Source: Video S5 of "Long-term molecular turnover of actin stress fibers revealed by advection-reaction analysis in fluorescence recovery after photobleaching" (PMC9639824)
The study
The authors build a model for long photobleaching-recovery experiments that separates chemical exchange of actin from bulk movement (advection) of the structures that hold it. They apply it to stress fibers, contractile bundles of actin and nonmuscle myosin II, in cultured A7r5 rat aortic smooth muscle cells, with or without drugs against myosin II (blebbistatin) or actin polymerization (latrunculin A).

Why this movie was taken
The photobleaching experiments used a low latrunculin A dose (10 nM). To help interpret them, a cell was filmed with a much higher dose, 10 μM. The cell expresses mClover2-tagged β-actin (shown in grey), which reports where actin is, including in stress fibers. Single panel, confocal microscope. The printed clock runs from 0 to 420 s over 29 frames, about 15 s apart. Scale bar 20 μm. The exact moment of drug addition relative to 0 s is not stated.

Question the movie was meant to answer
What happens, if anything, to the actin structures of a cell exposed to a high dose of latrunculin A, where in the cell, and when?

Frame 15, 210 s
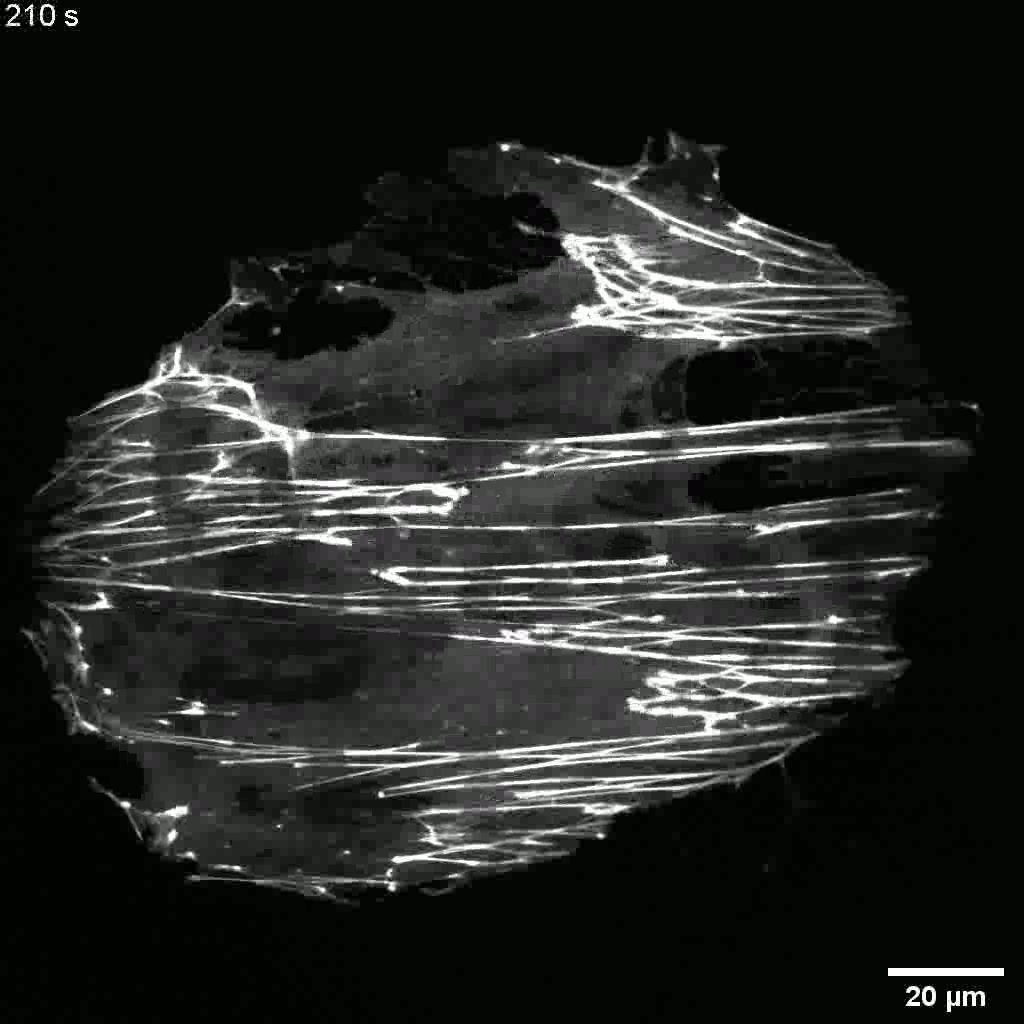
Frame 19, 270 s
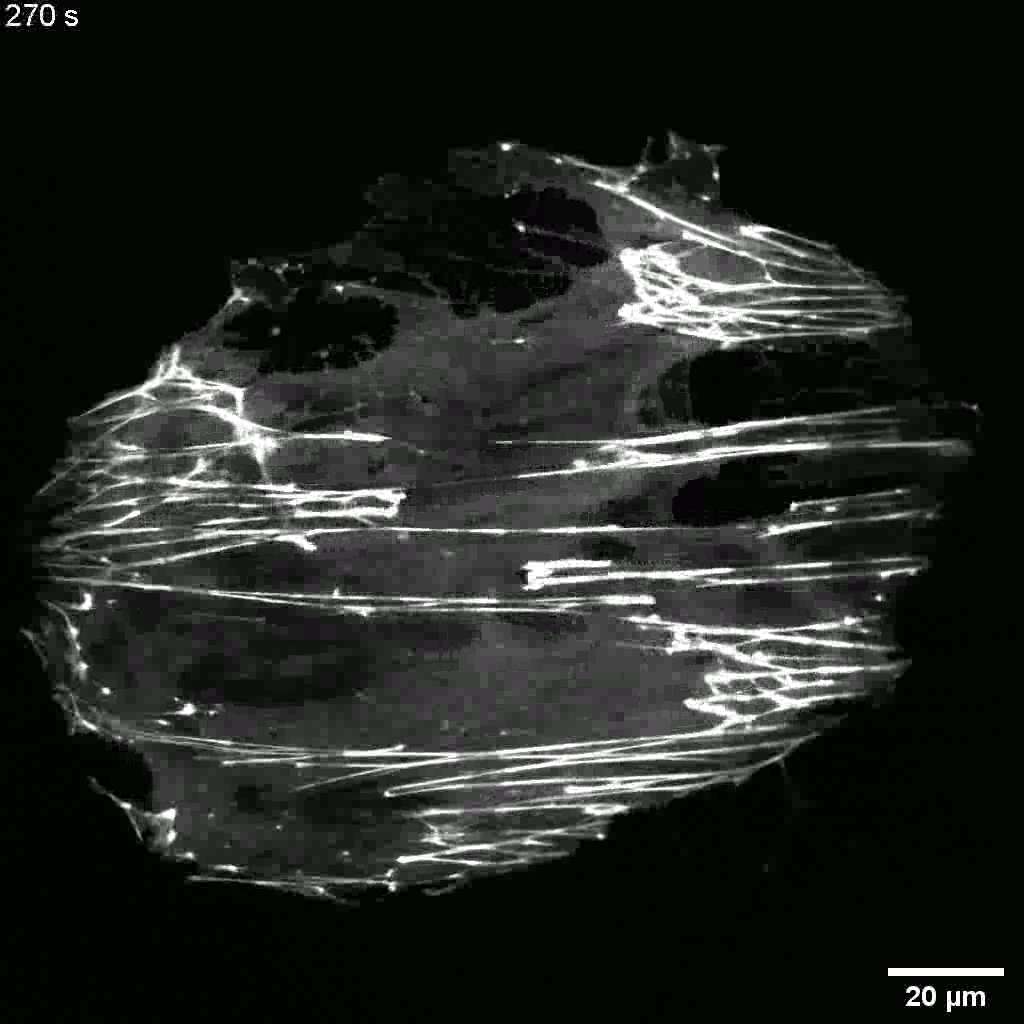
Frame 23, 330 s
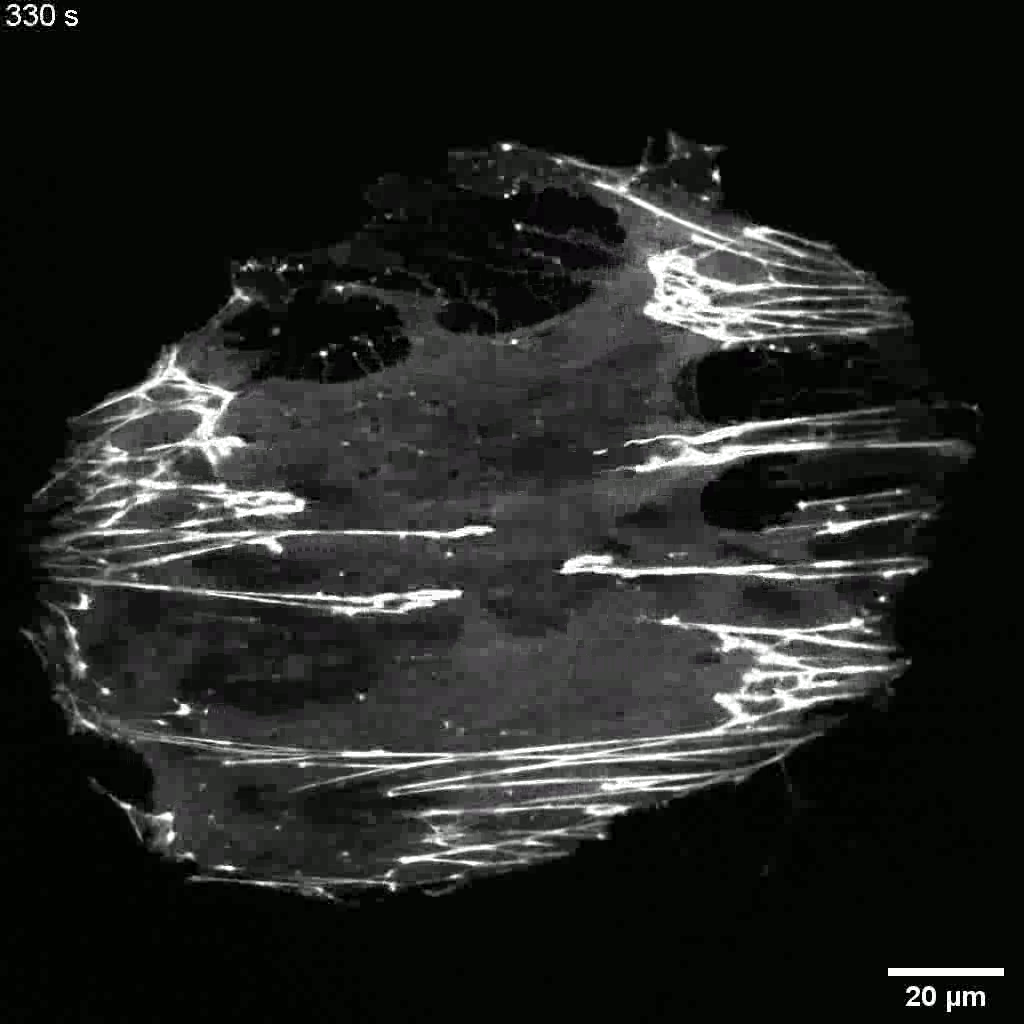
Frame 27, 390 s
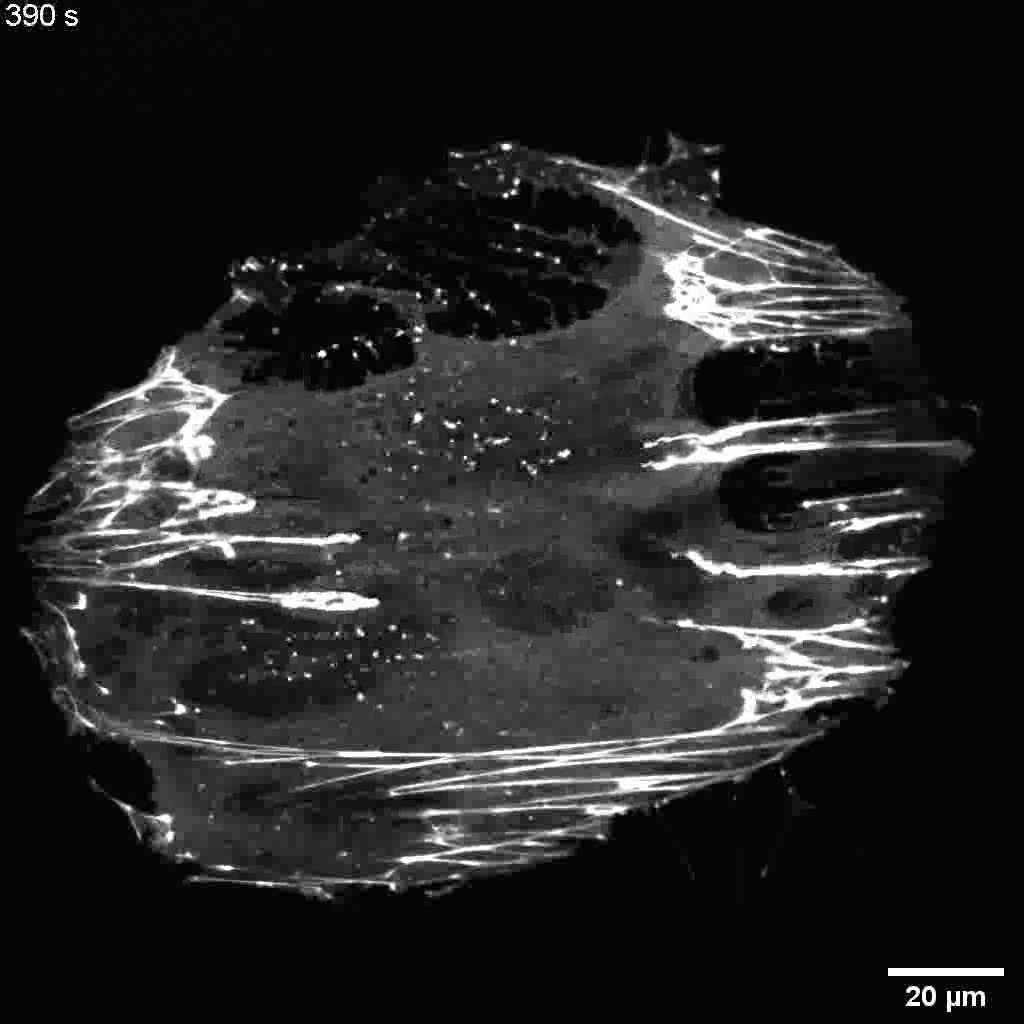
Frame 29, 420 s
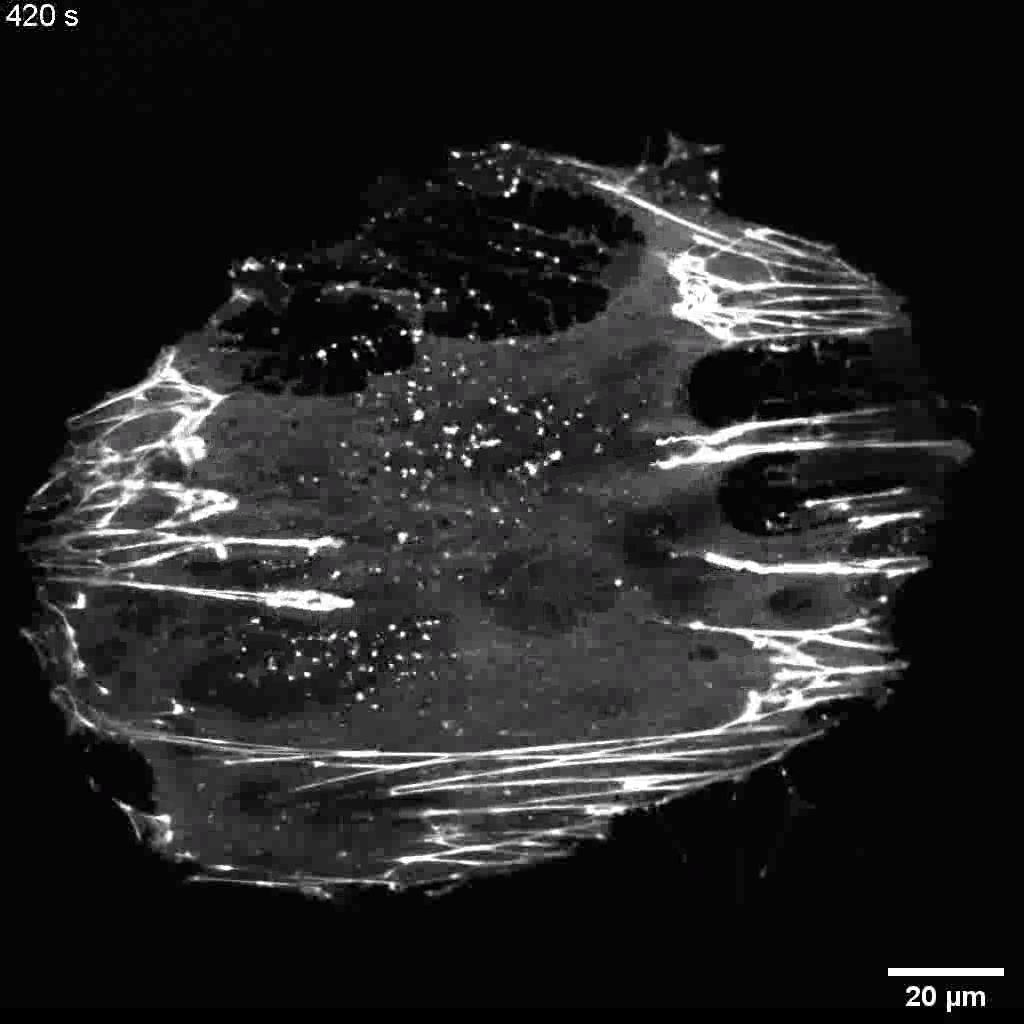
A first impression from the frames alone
Actin foci switch on late and almost together in two separate patches, long after bundles had left much of that area. Faint foci are seen from about 345 s. They brighten and multiply to 420 s in two well-separated patches, while the central right and lower-margin areas gain few. Much of the upper patch lost its oblique bundles by about 120 s, and the lower-left zone was already bundle-poor by 30 to 60 s. The delay is therefore minutes, and onset looks more synchronous than the local bundle departures. Inference: a cell-wide threshold, such as failure of a residual cortical mesh once polymerization stops, may let it break into small myosin-pulled asters. A row along the wake of one retreating bundle suggests that some foci instead form from bundle remnants. Both patches also seem to lie in areas of weaker diffuse actin, as if mesh is being gathered into foci.

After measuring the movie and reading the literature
Late actin dots after latrunculin, densest in two patches
About six minutes into a movie of one cell given a high dose of an actin-blocking drug, small actin dots multiply, most densely in two areas already emptied of most actin cables, much like a second-phase drug response reported in other cell types.

What cannot be tested comes first: this is one cell in one movie, without myosin, adhesion or depth information, so the cause of the foci is inference.

What is seen is clear. The cell's stress fibers retract, as the authors say, and then small actin foci multiply in bundle-free cytoplasm, which the text passages read do not mention. Of 183 foci at the end, 141 were first detected from frame 25 on; across eight detector settings the share is 126-173 of 186. Two areas hold 115 of 186 foci in 40% of the free interior, more clustered than any of 300 random draws. The other 71 foci lie elsewhere, so the patches are dense regions with soft edges.

The long delay is real, since births show no relation to local bundle loss at any of eight settings. Close timing is weaker. Patch medians differ by 0-2 frames, with the lower patch significantly earlier at the sensitive settings and not at the strict ones. The movie ends while foci are multiplying, and a compression surrogate recovered only 53% of foci at a fifth of their final strength, so faint earlier foci may have been lost.

The first reader's asters from collapsing mesh remain plausible but unproven. The dim background was already there at 180 s and rings around foci do not dim. Patch-wide background falls 9% in the upper patch, yet 7% in the focus-poor central oval and only 2% in the focus-rich lower patch. Foci converge only weakly. One row in a bundle's wake does condense, so bundle remnants contribute at least locally. Focus is steady in seven of eight regions and rises 17% in sharpness in one; local sinking of cortex is not excluded.

The literature makes the core ordinary. In PMC5070803, latrunculin A first makes stress fibers retract and then produces numerous micron-sized actin nodes. PMC5708734 times large clusters in HeLa at 600-750 s and finds none in NRK by about 1000 s. Here the dose is higher and the response comes sooner on the printed clock, though the time of addition is unknown.

What is left as new is a smooth muscle example with uneven node density. Repeats on raw data, z-stacks, myosin II and DAAM1 labels, and blebbistatin plus latrunculin would decide the rest. I rate it a new case of a known kind, of low to modest interest.

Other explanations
1. Stress-fiber remnants condensing (0.17 as main cause). For: one row in the wake of a bundle at frames 24-25 becomes fewer, larger foci by 29. Against: no relation between birth and bundle loss; 7 of 62 patch foci where no bundle was ever detected, though remnants below detection could remain. Not ruled out.
2. Focus change or cortex sinking into the optical section (0.08). For: patch signal rises; sharpness rises 17% in 1 of 8 regions. Against: 7 of 8 stable, drift nil. Local sinking needs z-stacks.
3. Adhesion or membrane-retraction remnants (0.07). For: similar dots in dark retracted areas. Against: those brighten gradually from about frame 17. No paxillin label.
4. Codec (0.02 as sole cause). It shifts the apparent onset and exaggerates the 24-25 step; it cannot produce the bright foci seen by 29.
5. Podosomes (0.01). A7r5 makes them with phorbol ester (abstract only); they need actin assembly (established knowledge).

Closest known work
Nearest: PMC5070803 (opened). MEF and HeLa JW cells in 200-800 nM latrunculin A: stress fibers retract and disappear, then numerous micron-sized actin nodes appear. It cites nodes containing DAAM1 and filamin A linked by myosin II; nodes are mostly static in DAAM1-lacking H460 cells; beads-on-a-string actin forms at the membrane. Same: drug, order, size. Differs: cell type, dose; no patches in the passages read.
PMC5708734 (opened): HeLa in 200 nM, large clusters from 600-750 s, growing in size and falling in number; none in NRK by about 1000 s. Same: delay and growth. Differs: later, lower dose.
PMC4847871 (opened): cytochalasin B patches by 30 min, most with adhesion proteins; cites filaments converging on a myosin II core. Different drug.
PMC5316839 (opened): HeLa asters driven by Arp2/3, not by myosin. Different trigger.
Luo 2013, the original node paper, was searched for and not found.
Left as new: one A7r5 cell at 10 uM, earlier on the printed clock, with uneven, two-patch node density.

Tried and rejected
Bundle-loss timing as predictor: no correlation at 8 of 8 settings. Uniform scatter: rejected. Codec-only onset: rejected for the bright rise, not for the exact start. Whole-field focus shift: unlikely, 7 of 8 regions stable, one up 17%. Local depletion: first judged absent from rings; the patch-wide test found a 9% fall in the upper patch, but comparable falls where foci are few and 2% in the lower patch, so undecided. Contraction between foci: 62 of 86 foci tracked, weak. Frame-13 counts in a check include bundle fragments and are not used. The JPEG test is a surrogate, not the movie's codec. Alignment of foci with the bleached stripes seen from frame 2 was not tested.

